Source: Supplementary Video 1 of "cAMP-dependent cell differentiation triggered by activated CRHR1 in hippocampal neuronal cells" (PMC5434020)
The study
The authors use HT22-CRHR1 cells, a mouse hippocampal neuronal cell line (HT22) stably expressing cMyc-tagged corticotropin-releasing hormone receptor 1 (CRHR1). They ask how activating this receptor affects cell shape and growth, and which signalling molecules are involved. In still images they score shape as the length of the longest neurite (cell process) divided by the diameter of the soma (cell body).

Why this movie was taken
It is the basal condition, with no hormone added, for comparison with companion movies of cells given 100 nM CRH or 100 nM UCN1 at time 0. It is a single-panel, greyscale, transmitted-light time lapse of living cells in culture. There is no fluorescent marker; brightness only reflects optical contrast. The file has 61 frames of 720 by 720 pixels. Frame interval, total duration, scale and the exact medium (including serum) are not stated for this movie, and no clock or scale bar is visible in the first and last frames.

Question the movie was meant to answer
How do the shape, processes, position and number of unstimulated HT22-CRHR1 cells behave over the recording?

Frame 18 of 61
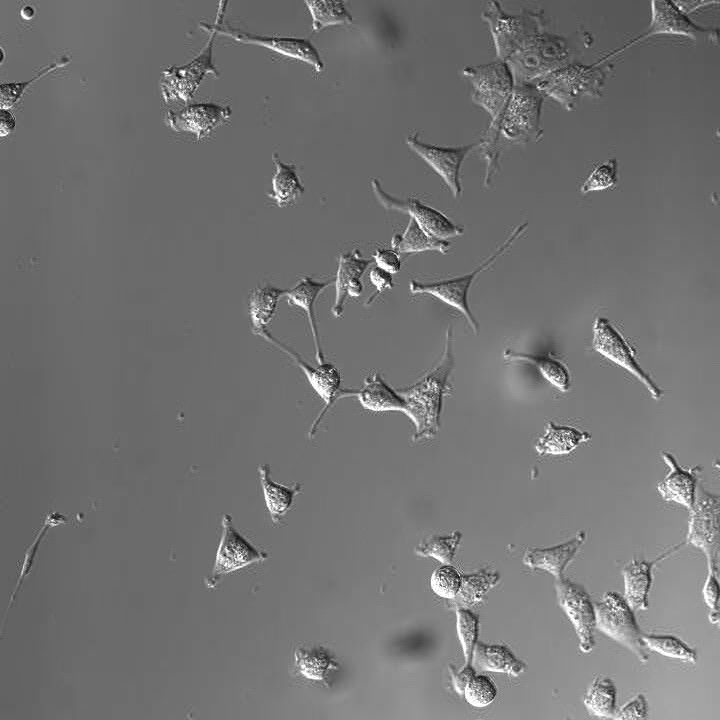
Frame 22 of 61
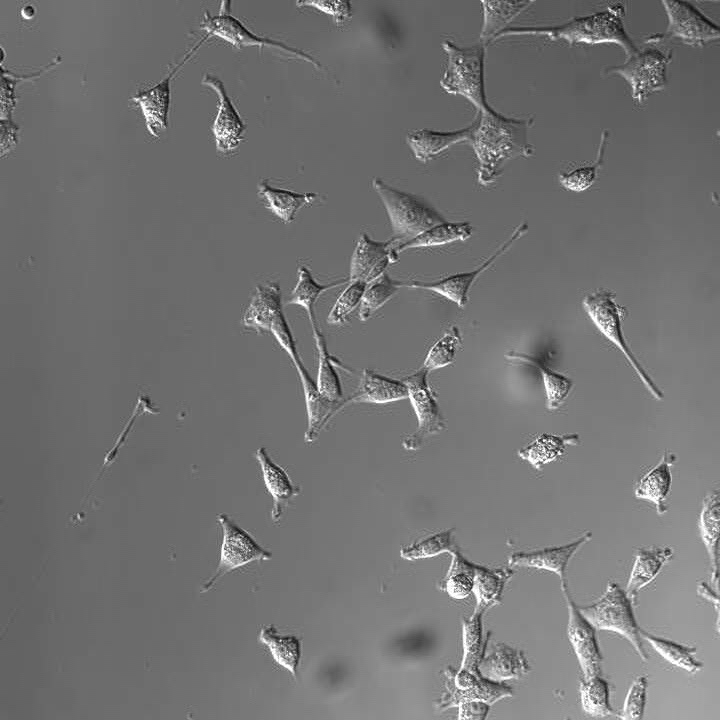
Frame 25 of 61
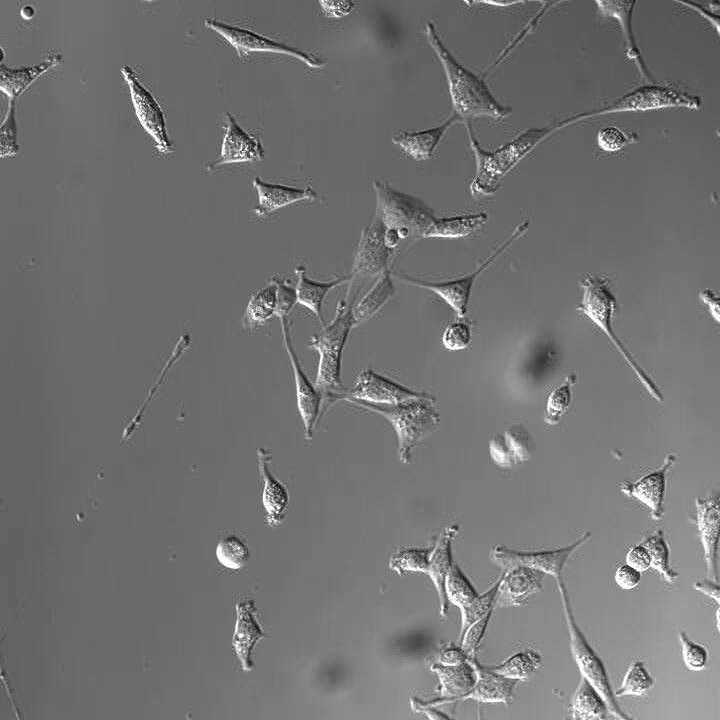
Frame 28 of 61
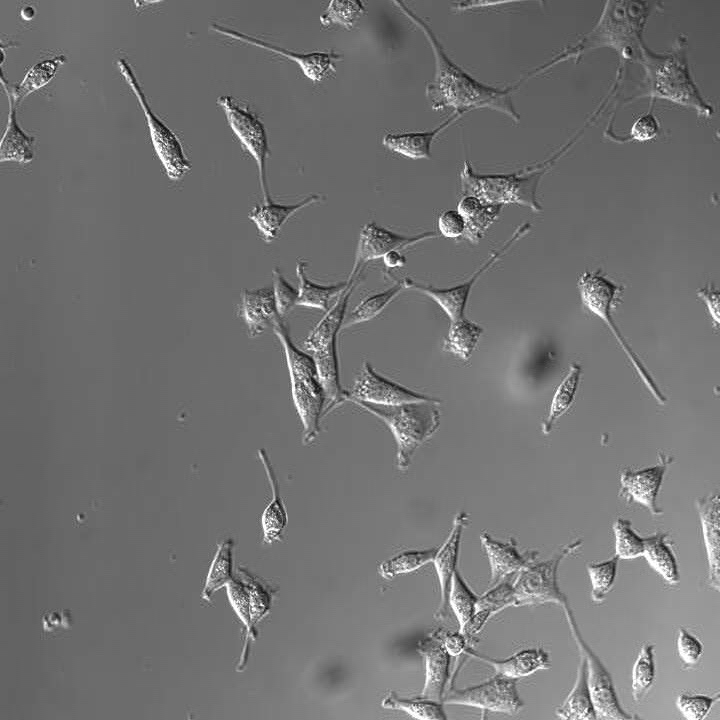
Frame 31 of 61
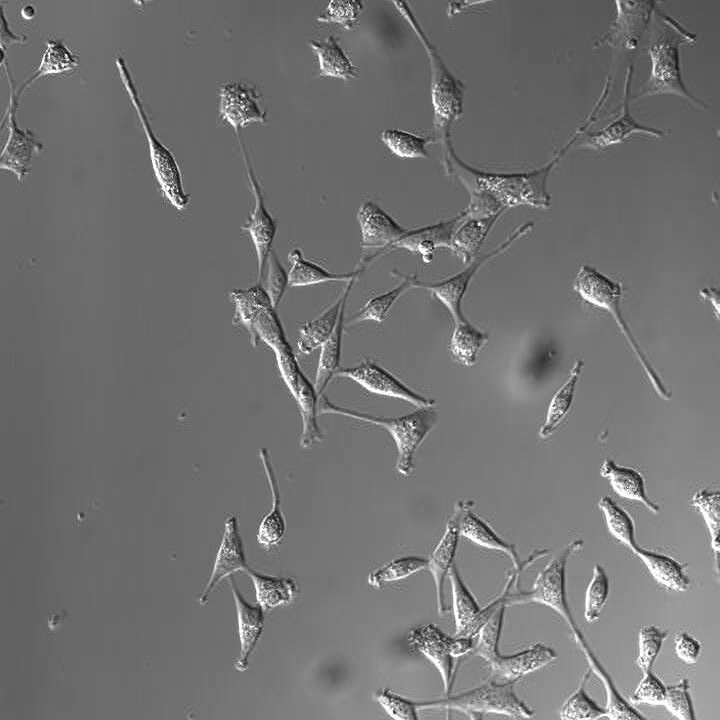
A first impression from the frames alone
A very thin body without a visible soma crawls persistently across empty substrate, then vanishes. Seen: by frame 16 a slender object enters at the left edge. Through frames 18, 19, 21, 22, 23 and 25 it advances steadily up and to the right with a small leading swelling and a trailing thread. It is far narrower than any soma nearby. By frame 26 it is gone, and a tiny residue sits farther back near its earlier path until about frame 35. My notes missed it. Known from other work: anucleate fragments can crawl. Inference: this could be a process severed at the soma that keeps autonomous, persistent motility, which would make it an unexpected product of the process breakage in this culture. A thin living or dying cell is the main alternative.

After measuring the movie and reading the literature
A thin cell fragment crawls without visible nucleus
One sliver, far thinner than a cell body and with no visible nucleus, crawls almost straight for about three hours in an untreated culture of a mouse hippocampal cell line, and its front goes on for about one more hour after its trailing thread breaks; without a DNA dye or a view of its origin, that it is a cell-process fragment is likely but unproven.

A cell stripped of its nucleus can still crawl, and a cell process carries at its tip much of what crawling needs. Is the thin object on the left of this untreated culture such a piece? Two tests that would settle it, a DNA marker and a view of its origin, cannot be run. A third, whether processes seen to break off then crawl, came out against: 0 of 3 did.

The object is real, but it is one object. It enters at frames 14-15 and crosses bare substrate until frame 25, about 3.3 hours. Its ruffling front covers 324 px along a 327 px path, and a spindle-shaped swelling follows. Fixed dots stay put. At 12-18 px it lies in the lowest few percent of widths, beside a 32-33 px dividing cell, and shows no nucleus. Over six intervals its rear moved 130 px and its midpoint 156 px. Among 102 automatic tracks in the field, one reached 130 px and none 156 px. Fast nucleated cells are thus rare but exist.

A thread joined it to the image edge through frame 21 and had broken by frame 22. In the following hour the front moved 75 px and the rear 33 px. Movement without a visible tether is therefore shown for one hour, partly as stretching; before that it is inferred.

The 'residue' is a doublet that is new in frame 26, about 250 px from the last position. The object's fate is unknown.

Severing does occur. In the CRH movie a cell rounds to divide, its long process breaks, and the isolated fan-like tip ruffles for about three hours until a neighbour arrives; where it could be measured it shifted only about 10 px. In the main movie a long process vanishes and leaves a near-stationary ball. In the UCN1 movie a thin piece beads and shrinks in place. Severed pieces can stay active, but crawling was seen only in the object whose origin is off field.

I favour an anucleate process fragment at about 70%. A thin cell with a squeezed nucleus, or the tip of an off-field cell's process, remain open. Absence of a nucleus, origin and cause are untested.

The source paper's searched text, Figures 2, 3, 4, 6 and 7 and the supplement pages seen do not report it. The nearest paper I opened describes blebbisomes, motile nucleus-free bodies shed by cultured cells. What is left as new is the rod-like, growth-cone-tipped form and straight path in a neuronal line, from a single example.

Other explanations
1) A very thin living or dying cell with a stretched nucleus (about 17%). For: the rear swelling could hold a compressed nucleus; the object vanishes within one frame, as a detaching dying cell would; a nucleated cell can be nearly as fast (1 of 102 tracks). Against: swelling 10-14 px against a 32-33 px mitotic cell, no nucleus resolved. Compressed DIC cannot exclude it.
2) Advancing tip of a process of an off-field cell, cut only at the end (about 12% as the whole account). For: a thread reached the edge through frame 21, and after the break the rear moves only 33 px. Against: the rear swelling advanced with the front earlier, and the front moved 75 px after the break. It may hold for frames 15-21.
3) Drift or debris (<1%). Against: fixed dots do not move; the front ruffles.
4) Compression, splice or display artefact (<1%). Continuous for 11 frames; no unusual frame difference at 25-26.
Fate, detached with or without resettling as the doublet: cannot tell.

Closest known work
Nearest opened: PMC11906356 (passages), 'blebbisomes': nucleus-lacking, organelle-rich bodies released by motile human and mouse cells, about 10 and up to 20 µm, motile independently of cells. Same: spontaneous release in culture, no definable nucleus, independent motility. Differs, and is what is left as new: a thin polarised rod with a ruffling tip, not a blebbing body, moving straight for hours in a neuronal line (n = 1).
PMC7500557 (passages): enucleated fibroblasts; states that earlier work found the nucleus dispensable for polarisation and 1D/2D migration. Differs: whole cytoplasts made with drug and centrifugation.
PMC10723291 (passages): a C. elegans leader cell fragments in Rac-pathway mutants; the enucleate patch can lead a gonad branch. Differs: in vivo, mutant, non-protrusive.
Not opened, abstracts only: PMC12341899, PMC6841717 (enucleated amoebae migrate), PMC4552846 (cut Dictyostelium fragments bleb), PMC5206284 (model of polarised lamellipodial fragments), PMC11524947 (growth cones likened to crawling cells).
From memory, unverified: classic papers on isolated growth cones and autonomous cytoplasmic fragments, which would be closer still; a title search did not find them.

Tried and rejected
Drift: rejected. A static process merely lengthening: rejected for the period up to the break, since the rear swelling advances; after the break, partial stretching stands. Residue left along the path: not supported, it is new at frame 26. Left-edge object in frames 46-61: still runs off field, not counted. Soma-less rod in Video 2 frames 1-12: joined to a cell that pulls it in. Thin body in Video 2 frames 44-58: attached to a cell that then blebs or dies. Automatic thin-object search: found the main fragment as an 8-frame track but elsewhere mostly static dots and processes, and not clearly the Video 2 piece, so its null is weak. Automatic following of severed pieces: worked for Video 2 frames 9-14 and main frames 53 and 55-58, failed in Video 2 frames 15-18 and for the Video 3 piece, which are judged by eye only.

